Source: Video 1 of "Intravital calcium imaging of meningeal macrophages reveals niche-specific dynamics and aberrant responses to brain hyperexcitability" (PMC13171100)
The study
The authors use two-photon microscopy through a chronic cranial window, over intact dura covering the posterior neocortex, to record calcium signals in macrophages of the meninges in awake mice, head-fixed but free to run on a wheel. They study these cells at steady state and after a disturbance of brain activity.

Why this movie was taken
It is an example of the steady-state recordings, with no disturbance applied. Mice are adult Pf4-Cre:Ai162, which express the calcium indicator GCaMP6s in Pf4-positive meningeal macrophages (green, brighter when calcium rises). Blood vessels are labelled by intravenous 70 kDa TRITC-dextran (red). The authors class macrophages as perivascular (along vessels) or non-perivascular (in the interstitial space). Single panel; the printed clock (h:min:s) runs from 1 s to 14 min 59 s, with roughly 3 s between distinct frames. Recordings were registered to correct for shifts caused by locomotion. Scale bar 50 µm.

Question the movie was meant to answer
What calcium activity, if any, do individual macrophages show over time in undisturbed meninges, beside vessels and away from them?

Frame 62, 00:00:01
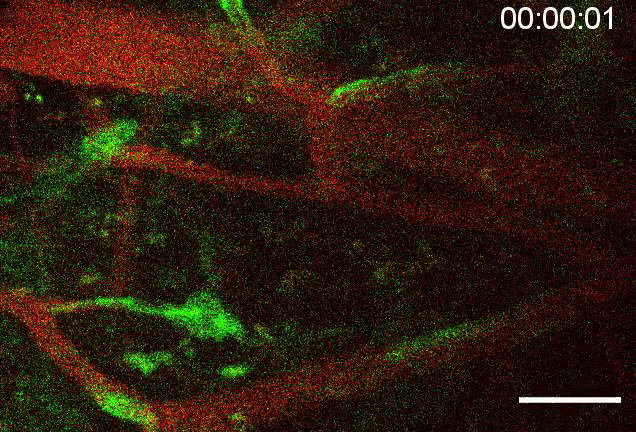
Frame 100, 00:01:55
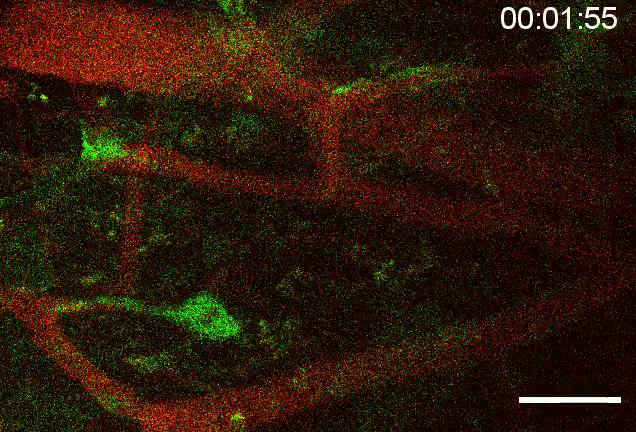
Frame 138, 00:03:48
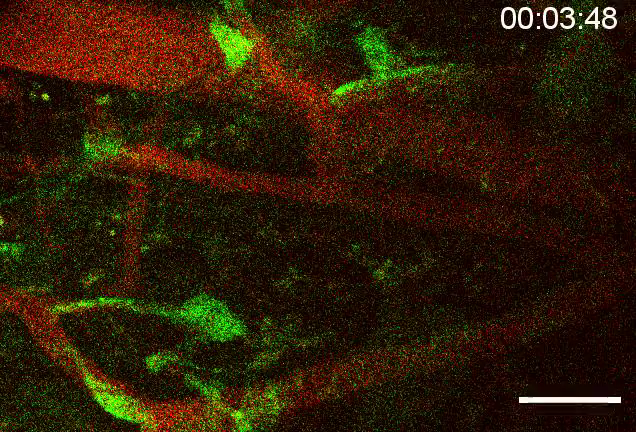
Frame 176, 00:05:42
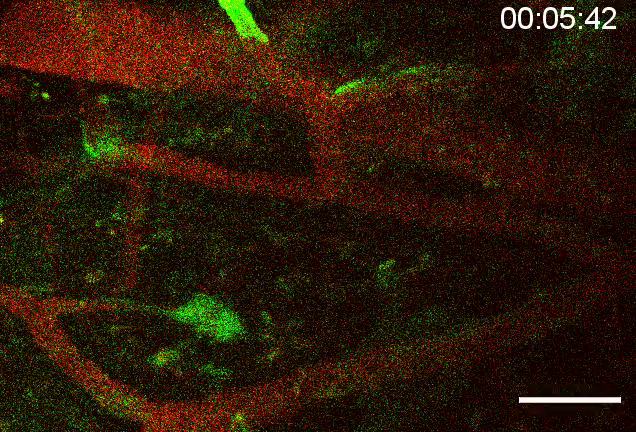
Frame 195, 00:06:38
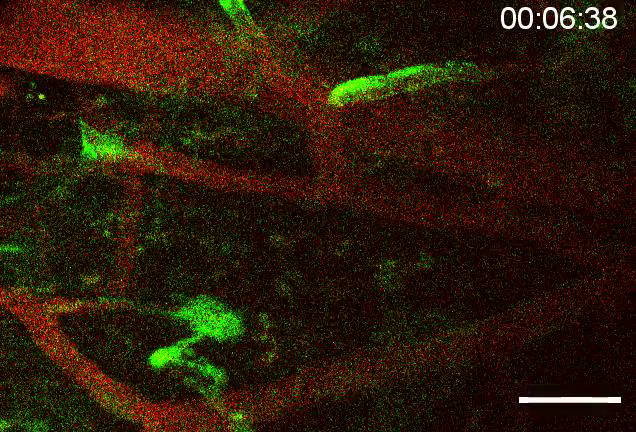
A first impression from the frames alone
The same group of macrophage structures is active in the first minute and again in the late surge, in a similar order. Seen: around 0:21-0:54 the bend and lower-vessel cells peak first, then the junction cell, then the large-vessel strand, while the large cell's process is also bright. From 11:06 the lower-vessel cell and then the bend cell with the process rise, followed by the junction cell near 11:45-11:57 and the strand from about 12:21. The thin vertical strand above the large cell is visible at 0:26 and 0:52 and again from about 12:09. The notes treat the start as scattered activity and the surge as new, but membership largely repeats about 11 min apart. Inference: a slow tissue-wide state (arousal, running, vessel motion, circulating signal) may repeatedly recruit a fixed subset. Against it: the movie opens mid-event, at 5:11-6:16 the strand rises before the junction cell, and a returning focal plane could reveal the same structures.

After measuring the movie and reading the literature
Some brain-lining immune cells light up together twice
In one movie, 9 of 10 chosen calcium-active immune-cell structures that join a strong late surge in the meninges also brightened, mostly weakly, in the first 80 seconds; whether they are a fixed group is unproven, no general order was found, and the paper already reports that such cells are often active together.

Macrophages of the meninges show calcium rises lasting tens of seconds to minutes. The first reader noticed that structures bright in the opening minute of Video 1 are largely those bright in the surge after 11 minutes, in a similar order.

What fails comes first. The order is not general: the reader's six structures agree (rho about 0.8), but 14 structures give about 0.2 (p above 0.2), and a cluster at 5:08-6:50 runs in reverse. Exclusivity is unproven: 2 of 4 cells outside the surge also fire early (Fisher p=0.18). The overlap is of weak events: at half of full range only 3 of 10 late-set units are early-active, no more than chance. Detrended, the early peak in the population average is not exceptional for the whole 0-650 s (p=0.135).

What holds is the overlap of weak early activity. All named structures rise above noise in the first 80 s, most to 40-70% of full height. At a threshold of 0.3, 9 of 10 late-set units are early-active, against 1-5 in seven other windows. Shifting traces independently gives p<0.001, or 8 of 10 and p=0.004 after detrending, with no excess among the other four cells. This is one field, two episodes, the first cut by the movie start.

Focus return is unlikely but not closed. Off-cell red and green change late; early frames resemble the quiet middle. Near the lower vessel red is ambiguous. There is no inert dye in the cells.

Cause is untested. Image jitter outside cells correlates with calcium rises at 0-9 s, and also 6 s before, as movement-linked drive might. But jitter is low when the early group peaks and largest when another mix is active, so it does not select this set.

In Video 2, 3 of 8 outlined structures recur in three pre-CSD windows, chosen after looking; four do not.

The paper already reports 49.3% of macrophages co-activating regardless of distance, suggests a shared driver, and ties dural perivascular cells to vasomotion during running. Its seven figures and checklist do not show whether the same members recur. Searches found no such test elsewhere.

Verdict: a real early co-activation whose members over-represent the late set in this one field; a fixed ensemble remains a minority reading (20%), a fixed order is not supported. The deciding test is many long sessions with wheel, vessel diameter and an inert fluorophore, scored against shuffled traces.

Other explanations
1. Fixed subset repeatedly recruited by a slow tissue-wide state (about 22%). For: 9 of 10 late-set units early, p<0.001, other windows 1-5; trio in Video 2. Against: Fisher p=0.18, 3 of 10 at threshold 0.5, detrended p up to 0.135 (0.38 without strand and process), no general order, two episodes, one cut by the movie start.
2. Chance overlap of a broad surge with a random early cluster (about 13%). For: surge takes 10 of 14 units; 11 of 14 are early-active. Against: late-set count p<0.001 while the other four show no excess.
3. A focal plane visited early and again late (about 5%). For: red correlation outside cells between early and late falls to 0.958-0.971 with a real late view change; around the lower vessel the early red projection is 0.48, around the bend 0.19. Against: off-cell red projection on the late axis is -0.20 to 0.09 early, -0.08 to 0.17 in the middle, 0.80-1.17 late; green 0.04 early, about 0.95 late; around the lower vessel the quiet period at 100-185 s is 0.39 and around the bend 0.44, so locally raised values occur without activity; over the whole field the surge starts (655-685 s) with red axis -0.01 though off-cell green is already 0.29, and locally around the lower vessel red is 0.26. The needed test, an inert fluorophore in the cells, cannot be run.
4. Start-of-recording disturbance (about 2% alone, possible contributor). For: about 2 px displacement in the first frames, off-cell green 25.8 against 23.5 later. Against: peaks staggered from 22 to 64 s.

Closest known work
Nearest: PMC13171100 (opened, the source). Same cells, co-activation and a proposed shared driver. What is left as new: only that in one field the late-surge set is over-represented in an earlier cluster. PMC7402678 (opened by passages): awake microglia; Lck-GCaMP6f shows small, widespread, temporally coordinated events; another cell type, no recurring set in the passages read. PMC10942541 (opened by passages; same laboratory): running deforms and Z-shifts the meninges and activates afferents; a candidate driver and a focus confound, no macrophages. PMC10709653 (abstract only): a subpopulation of oligodendrocyte precursors raises calcium transients during exploratory locomotion. PMC12890529 (abstract only): alveolar macrophage calcium and Cx43 coupling. Eight searches, openly licensed titles and abstracts only, found no recurring macrophage calcium ensemble.

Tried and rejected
Stereotyped order: fails with all members, reversed in a middle cluster. Focus return: off-cell axes detect the late change but not an early one, local values mixed. Fixed bright puncta as focus markers: several sit beside active cells, and some dim late (one from 142 to 52-60), so not usable either way. Vessel diameter: noisy, no vasomotion claim. Global displacement as running proxy: not significant. First jitter measure could carry green bleed, so repeated with cells masked. First box for the faint vertical strand was swamped by a cell flashing at about 12:21-12:33, redrawn in a check. Circular-shift test on the reader's own set (p=0.0002) is selection-biased and not relied on. Not possible here: wheel or pupil alignment, inert fluorophore, other sessions.

